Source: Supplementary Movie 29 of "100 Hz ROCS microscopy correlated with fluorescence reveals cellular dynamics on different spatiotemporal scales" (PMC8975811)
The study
The authors develop rotating coherent scattering (ROCS) microscopy, a fast label-free laser-scattering method that can be combined with fluorescence, and test it on several kinds of living cells.

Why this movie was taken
It is part of the work on LecA, a lectin from Pseudomonas aeruginosa that binds the host glycolipid Gb3. H1299 human lung carcinoma cells were given Cy5-labelled LecA (5 µg/ml). This single grey panel is a magnified region (ROI 2) at the cell periphery. It shows scattered light, not Cy5 fluorescence: brighter means stronger scattering, without molecular specificity. Total internal reflection illumination reaches about 0.2-0.3 µm above the coverslip. Acquisition was at 100 Hz (10 ms per image); the printed clock runs from 0.00 to 9.98 s, and only about half of the 1000 frames are distinct. Scale bar 2 µm. The exact time after LecA addition is unsure (probably about 20 min), and the main text and the movie list describe this movie differently.

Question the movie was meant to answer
What motion, if any, can be seen at the edge and cortex of a LecA-treated cell over 10 s, where is it, and how fast?

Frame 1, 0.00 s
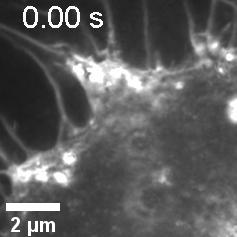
The basal surface of an H1299 cell meets the glass here, and its margin is held out by thin membrane processes, either filopodia or retraction fibres. Normally, actin bundles stiffen such processes, adhesions anchor them, and the contractile actomyosin cortex pulls the membrane between anchors inward. This margin fits that balance: it bows inward in smooth arcs between corners where fibres converge, and one strand joins the cell body around an oval, cell-free gap about 2 µm long. The arcs suggest tension, but a single frame cannot show whether the edge is retracting, advancing or at rest.

LecA has several Gb3-binding sites, so it can crosslink the glycolipid; in other work this clusters lipids, bends membrane inward and promotes uptake. The experiment asks whether the edge and cortex of a treated cell move within 10 s, and how fast.

At the start, strong scatterers crowd the fibre-bearing corners, while the cortex further in is dimmer and mottled, with a few isolated bright bodies. The crowded material could be vesicles, folded membrane, dense adhesions or lectin-clustered membrane; scattering cannot tell these apart, nor show where LecA is bound. With no untreated cell here, the architecture cannot be credited to LecA.

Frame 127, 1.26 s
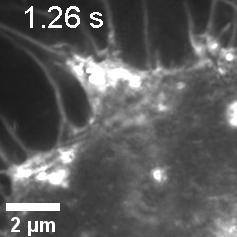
The cell holds its outline while the material behind it keeps rearranging. The fibres, the inward-bowed arcs and the oval gap stay in place to within about 0.1 µm, so anchorage and inward tension look balanced for now. Crawling edges in other cells often move less than that in a second, so slow advance or retraction remains possible.

Just inside the margin, the crowded scatterers at both corners change shape and partly merge or separate within tenths of a second. Adhesions normally persist for minutes, so this favours mobile vesicles or flexible membrane for at least part of that material. Deeper in, one diffuse body becomes compact and bright by about 0.2 s and stays so, its centre shifting about 0.2 µm overall. It is probably a vesicle or small organelle settling closer to the glass, though coherent interference between close neighbours could also brighten it. The cortical mottling changes too, without a clear common direction. None of this can yet be credited to LecA.

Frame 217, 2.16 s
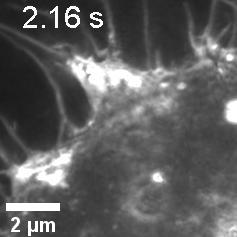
The cell keeps its anchored outline while scatterers near the basal membrane go on shifting, with no sign of directed transport. The fibres, arcs and oval gap hold to within about 0.1 µm, extending the balance between anchorage and tension to 2 s.

The isolated deep body breaks into a lobed, ring-like pattern from about 1.4 s, then is compact again by 2.16 s, only about 0.1 µm from where it was. This weakens my earlier idea of a vesicle settling near the glass: a confined vesicle or organelle bobbing, rotating or deforming fits better, although interference between neighbours could produce the same pattern.

Behind the middle arc, one small scatterer fades within about 0.3 s while another appears nearer the margin by 1.7 s, next to one that stays put. Vesicles moving in and out of the thin illuminated layer could explain this, but neither fusion nor uptake can be inferred. The lower corner's clumps also join into longer bands, again suggesting mobile membrane or vesicles.

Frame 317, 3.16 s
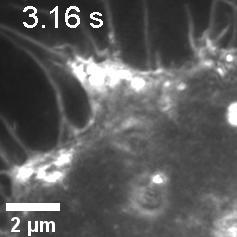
The bodies near the basal membrane are still moving within small territories, but the far fibre-bearing corner now begins to remodel. Most fibres and arcs and the oval gap stay within about 0.1 µm. At that corner, however, the two rounded bodies at the fibre bases lose their compact form from about 2.2 s: one disperses, and the other is drawn out into a short, tilted rod by 3.16 s. Flexible membrane or a shifting actin bundle could do this; scattering does not say which.

The isolated deep body opens into a notched, then faint lobed pattern between about 2.3 and 2.7 s, and is compact again at nearly the same place by 2.8-3.2 s. This second cycle supports a tethered or confined vesicle or organelle that bobs, rotates or deforms, although changing interference remains possible.

Behind the middle arc, diffuse material gives way by about 2.8 s to a hooked strand reaching roughly 1 µm inward, probably flexible membrane or a tubule but possibly several neighbouring scatterers. Beside the deep body, a faint ring tightens around its dark centre; its concentric fringes suggest a rounded organelle partly out of focus.

A clump rounds up at the inner end of the upper corner, and the lower corner's bands break up again. The earlier joining was therefore reversible, which fits local jostling.

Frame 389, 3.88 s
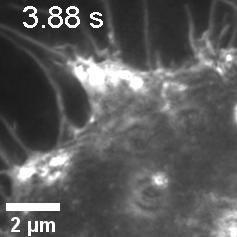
One large body near the basal membrane now makes a directed step while the middle arc and oval gap stay put. The strongly scattering body far behind the margin barely moves until about 3.5 s, then its near edge recedes by roughly 0.3 µm over 0.36 s, close to 0.9 µm/s, leaving it mostly out of view. A wider view of the same recording (Supplementary Movie 31) shows the whole body shifting sideways over this interval while it stays strongly scattering, so it neither shrinks nor tilts out of the illuminated layer. The speed is in the range of microtubule motors in other cells, so transport of a vesicle or organelle is plausible, but a single short run may still be a passive jump.

As it leaves, faint concentric fringes appear beside its path from about 3.64 s, probably a rounded organelle nearing the illuminated layer. Behind the middle arc, the hooked strand and neighbouring spots come to look linked by an angular outline, perhaps flexible tubules or folded membrane, though fusion is not shown. The isolated deep body becomes lobed again in place, extending its confined fluctuations.

At the far fibre-bearing corner, the base rod lengthens and thins while the other base stays diffuse, so remodelling goes on there although the rest of the margin is still.

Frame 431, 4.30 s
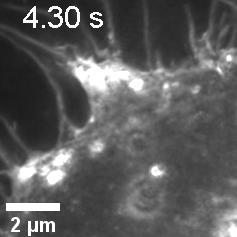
Several small bodies near the basal membrane now leave their local territories while the anchored margin still holds. The isolated deep body fluctuates in place until about 4.08 s, then moves roughly 0.4 µm toward the margin by 4.30 s, about 1.5-2 µm/s. It also separates from the rounded organelle beside it, which hardly moves, so whole-cell or stage drift is unlikely. Its earlier confinement was therefore temporary: a motor pulling on microtubules could explain the step, as could release from a tether.

Behind the middle arc, the angular outline breaks up and a small ring-like body slips about 0.5 µm along the margin, slowing as it goes. This weakens my idea of linked tubules and favours separate vesicles, although a tubule could have divided.

Between the oval gap and the lower corner, a diffuse patch appears by 3.96 s and sharpens almost in place, probably a vesicle descending into the illuminated layer. The large far body is completely out of view by about 4.16 s.

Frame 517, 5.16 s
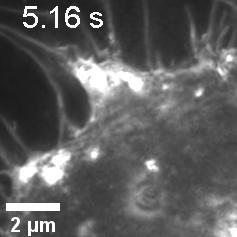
The small bodies behind the margin now mostly slow and settle, while the middle arc, most fibres and the oval gap hold within about 0.1 µm. The isolated deep body goes on toward the margin for roughly 0.5 µm, at about 1.7 µm/s at first, then slowing until it stalls near 4.72 s; its whole run covers about 0.9 µm in 0.6 s. It slips back about 0.1 µm, alternating between ringed and lobed patterns. A run that ends in renewed confinement fits motor pulling followed by detachment or tethering, although recoil or passive release remains possible.

The body between the oval gap and lower corner creeps about 0.25 µm inward at roughly 0.35 µm/s as it becomes compact. Opposite directions and different speeds point to independent movements rather than flow of the whole cortex.

Behind the middle arc, a ring of spots forms by 4.44 s and fades by about 5 s, probably a vesicle briefly entering the illuminated layer. Inward of the lower corner, a diffuse patch appears from about 4.94 s and curls into a crescent by 5.16 s, perhaps another body descending. Fine bands emerge inward of the oval gap, roughly parallel to the margin, from about 4.7 s; these may be actin bundles or membrane folds, but interference could also produce them.

At the far fibre-bearing corner, both fibre bases have now lost their rounded bodies, while a short bright streak beside them persists.

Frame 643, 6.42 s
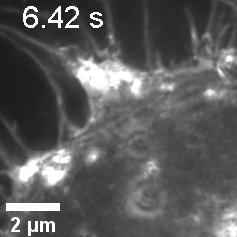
The body that slipped along the margin at about 4 s sets off again in the same direction. It has been tracked without a break since then; it barely moves until about 5.6 s, creeps about 0.15-0.2 µm away from the oval gap as its long axis turns parallel to the edge, then covers about 0.2 µm in the last 0.2 s, near 1 µm/s. Two runs of one body along one line, with a pause between them, fit a vesicle or short tubule pulled along a cytoskeletal track, although release from a tether remains possible. Its smaller neighbour stays put until about 6 s, then becomes a doublet; division or a second vesicle arriving could explain that.

Inward of the lower corner, the diffuse patch makes the largest excursion yet. It fades at 5.3 s, reappears compact by 5.46 s about 1 µm nearer the margin, then blurs, forms crescents and rings, and falls back by about 6.2 s. If it is one body, it covers that micrometre at roughly 3 µm/s while bobbing in and out of the illuminated layer; reversal within a second looks like loose, untethered motion more than a sustained run, and two bodies are not excluded.

The isolated deep body stays stalled but fades and turns granular, probably rising partly out of the illuminated layer or rotating. The faint ring beside it becomes clearer by about 6 s. Fine bands persist inward of the oval gap and appear behind the middle arc, modestly favouring actin bundles or membrane folds.

At the far corner, one fibre base begins to scatter strongly as a short segment.

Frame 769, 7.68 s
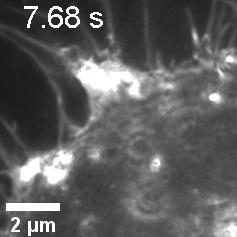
The body behind the middle arc fails to sustain its fast run, and most small bodies near the basal membrane are again confined. It shifts only about 0.25 µm in 1.26 s, near 0.2 µm/s, turning inward as it becomes compact and strongly scattering, so this stretch is a pause. A pause after two runs in one direction still fits a motor that has stalled or a cargo caught on a tether, but it does not show that a motor is attached.

The isolated deep body recovers from its granular state by 6.84 s and shows a dark-centred ring by 7.68 s, having moved only about 0.2 µm. Its earlier fading was therefore reversible, consistent with a tethered vesicle or organelle bobbing or rotating. The body between the oval gap and lower corner turns diffuse after 7.48 s, perhaps rising slightly. The patch inward of the lower corner flashes back as a crescent near 6.6 s and 7.0-7.2 s and fades in between, which fits repeated crossing of the illuminated layer.

The fine bands inward of the oval gap largely give way to mottling from about 7.3 s. Actin bundles usually last longer, so shifting membrane folds or interference now seem likelier.

At the far fibre-bearing corner, the segment on one fibre brightens steadily in place, while the middle arc and oval gap hold within about 0.1 µm. Denser actin or a membrane swelling on the fibre could cause this, as could the fibre settling closer to the glass.

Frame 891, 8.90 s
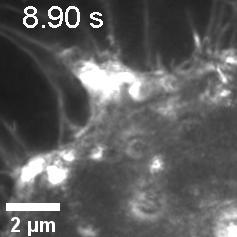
The body behind the middle arc makes a third run along the margin and then stops close to the far fibre-bearing corner. It covers nearly 0.3 µm between 7.68 and 8.0 s, near 1 µm/s, and then moves less than 0.1 µm by 8.8 s, for a total path of about 1.5 µm since 3.9 s. Three brief runs in the same direction, separated by pauses, make stop-and-go motor transport more likely than passive jumps; in other cells, early endosomes also move in bursts joined by pauses (PMC3167862). It flattens and dims as it stops but remains a compact body, while a granular cluster of new spots builds up beside it from about 8.2 s, perhaps other vesicles entering the illuminated layer.

The isolated deep body alternates between granular and ringed patterns within about 0.1 µm, so it stays confined. The body between the oval gap and lower corner becomes compact again by about 8.5 s, so its earlier blurring was reversible. The patch inward of the lower corner now stays in view as a crescent from about 8 s, so it is held near the glass for longer than before.

One lower-corner clump separates, but the strongest scatterers there are more compact than earlier. At the far corner, a curved process rises over the arc from about 8 s, so the edge itself changes shape there, by membrane protrusion or folding, while the middle arc and gap hold.

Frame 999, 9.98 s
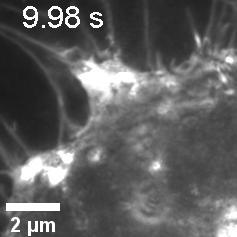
The cell ends the recording with its middle arc, most fibre shafts and the oval gap in place within about 0.1 µm, while the far fibre-bearing corner goes on changing. There, curved processes stand over the arc and the short, strongly scattering segment persists on its fibre, so anchorage and tension look balanced along most of this margin but not all of it. Ten seconds is too short to rule out slow retraction elsewhere.

The isolated deep body stays within about 0.1 µm as it brightens by 9.26 s, turns dim and granular by 9.62 s and is compact again at 9.98 s, as expected of a tethered vesicle or organelle. Beside it, the faint ring gives way to a broader, patchy ring, then scattered spots, probably material shifting within the illuminated layer. The body that ran along the margin creeps on by only about 0.2 µm, and the crescent inward of the lower corner fades from about 9.1 s.

The lower-corner clump that had separated rejoins its neighbour, while the upper corner's hooked inner lobe thins. Behind the middle arc, a band about 1.3 µm long sharpens parallel to the margin, perhaps an actin bundle or membrane fold.

Overall, a mostly steady edge with one remodelling corner borders a restless cortex, with confined fluctuations over tenths of a second and rare runs of 0.3-0.9 µm near 1-2 µm/s. Without an untreated cell, none of this can be assigned to LecA.

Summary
The basal margin of this H1299 cell is held out by thin fibres, with inward-bowed arcs between them that suggest a balance of anchorage and inward tension. Most fibre shafts, the middle arc and the oval gap kept their layout within about 0.1 µm for 10 s. Two places did not: the outer tips of the crowded material at the corners flanking the gap drew back about 0.2-0.4 µm, and the far fibre-bearing corner was remodelled from about 2.2 s onward.

Behind the margin, vesicles or small organelles mostly fluctuated in place, with occasional runs. A large body slid sideways out of view between about 3.5 and 4.2 s; a wider view of the same recording (Supplementary Movie 31) shows it moving whole, without shrinking. The isolated deep body ran about 0.9 µm toward the margin at 4.1-4.7 s, then stalled, ending about 0.5 µm from its place at 3.16 s. One small body, still until 3.9 s, moved about 1.5 µm along the margin in three runs in the same direction, ending near the far corner at 8 s. Inward of the lower corner, a body or patch appeared from about 4.9 s and made a rapid, reversed excursion of about 1 µm. Corner clumps joined and separated reversibly, though the lower corner's strongest scatterers became modestly more compact after about 6 s. Motor pulling is plausible for the runs, but unproven.

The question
The movie answers this partly. It clearly shows motion: scatterers near the basal membrane change within tenths of a second, and a few bodies make runs of 0.3-0.9 µm at roughly 1-2 µm/s, with one loose excursion near 3 µm/s if it is a single body (5.16-5.46 s). The edge is slower and uneven. Most fibre shafts and the middle arc barely move, while the corner tips beside the gap recede at about 0.02-0.04 µm/s and the far corner changes shape (0.00 against 9.98 s). Neither coordinated cortical flow nor a travelling wave is evident. Scattering cannot separate cortex from vesicles, and depth changes or interference can mimic motion. Without an untreated cell or LecA signal here, no effect of LecA can be assigned.

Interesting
1. The far fibre-bearing corner remodels. Two rounded bodies at the fibre bases lose their form from about 2.2 s and are gone by about 4.8 s, a short segment on one fibre brightens from about 6 to 8 s, and curved processes rise over the arc from about 8 s. This could be local actin assembly or membrane folding. I am confident of the change, not its cause. Test with actin and membrane labels, and Arp2/3 or formin inhibitors.

2. One small body moves in stop-and-go steps of about 0.5, 0.4 and 0.3 µm, always along the margin toward the remodelling corner. Early endosomes in other cells move in bursts joined by pauses (PMC3167862). Confidence in the path is high, in a motor moderate. Test with endosome, lysosome and LecA labels and with nocodazole.

3. The corner tips beside the gap draw back while their fibres and the gap outline stay, perhaps early retraction or inward actin flow. Confidence is moderate, because internal rearrangement could shift the apparent edge. Test with minutes-long recordings, a paxillin label and myosin inhibition, with and without LecA.

4. Two ringed structures near the isolated deep body, already faintly visible at 0.00 s, stay nearly in place while that body moves, though one breaks into spots near the end. They may be anchored rounded organelles. Confidence is low, since fringes distort their shape. Test with endosome, lysosome and mitochondrial markers.

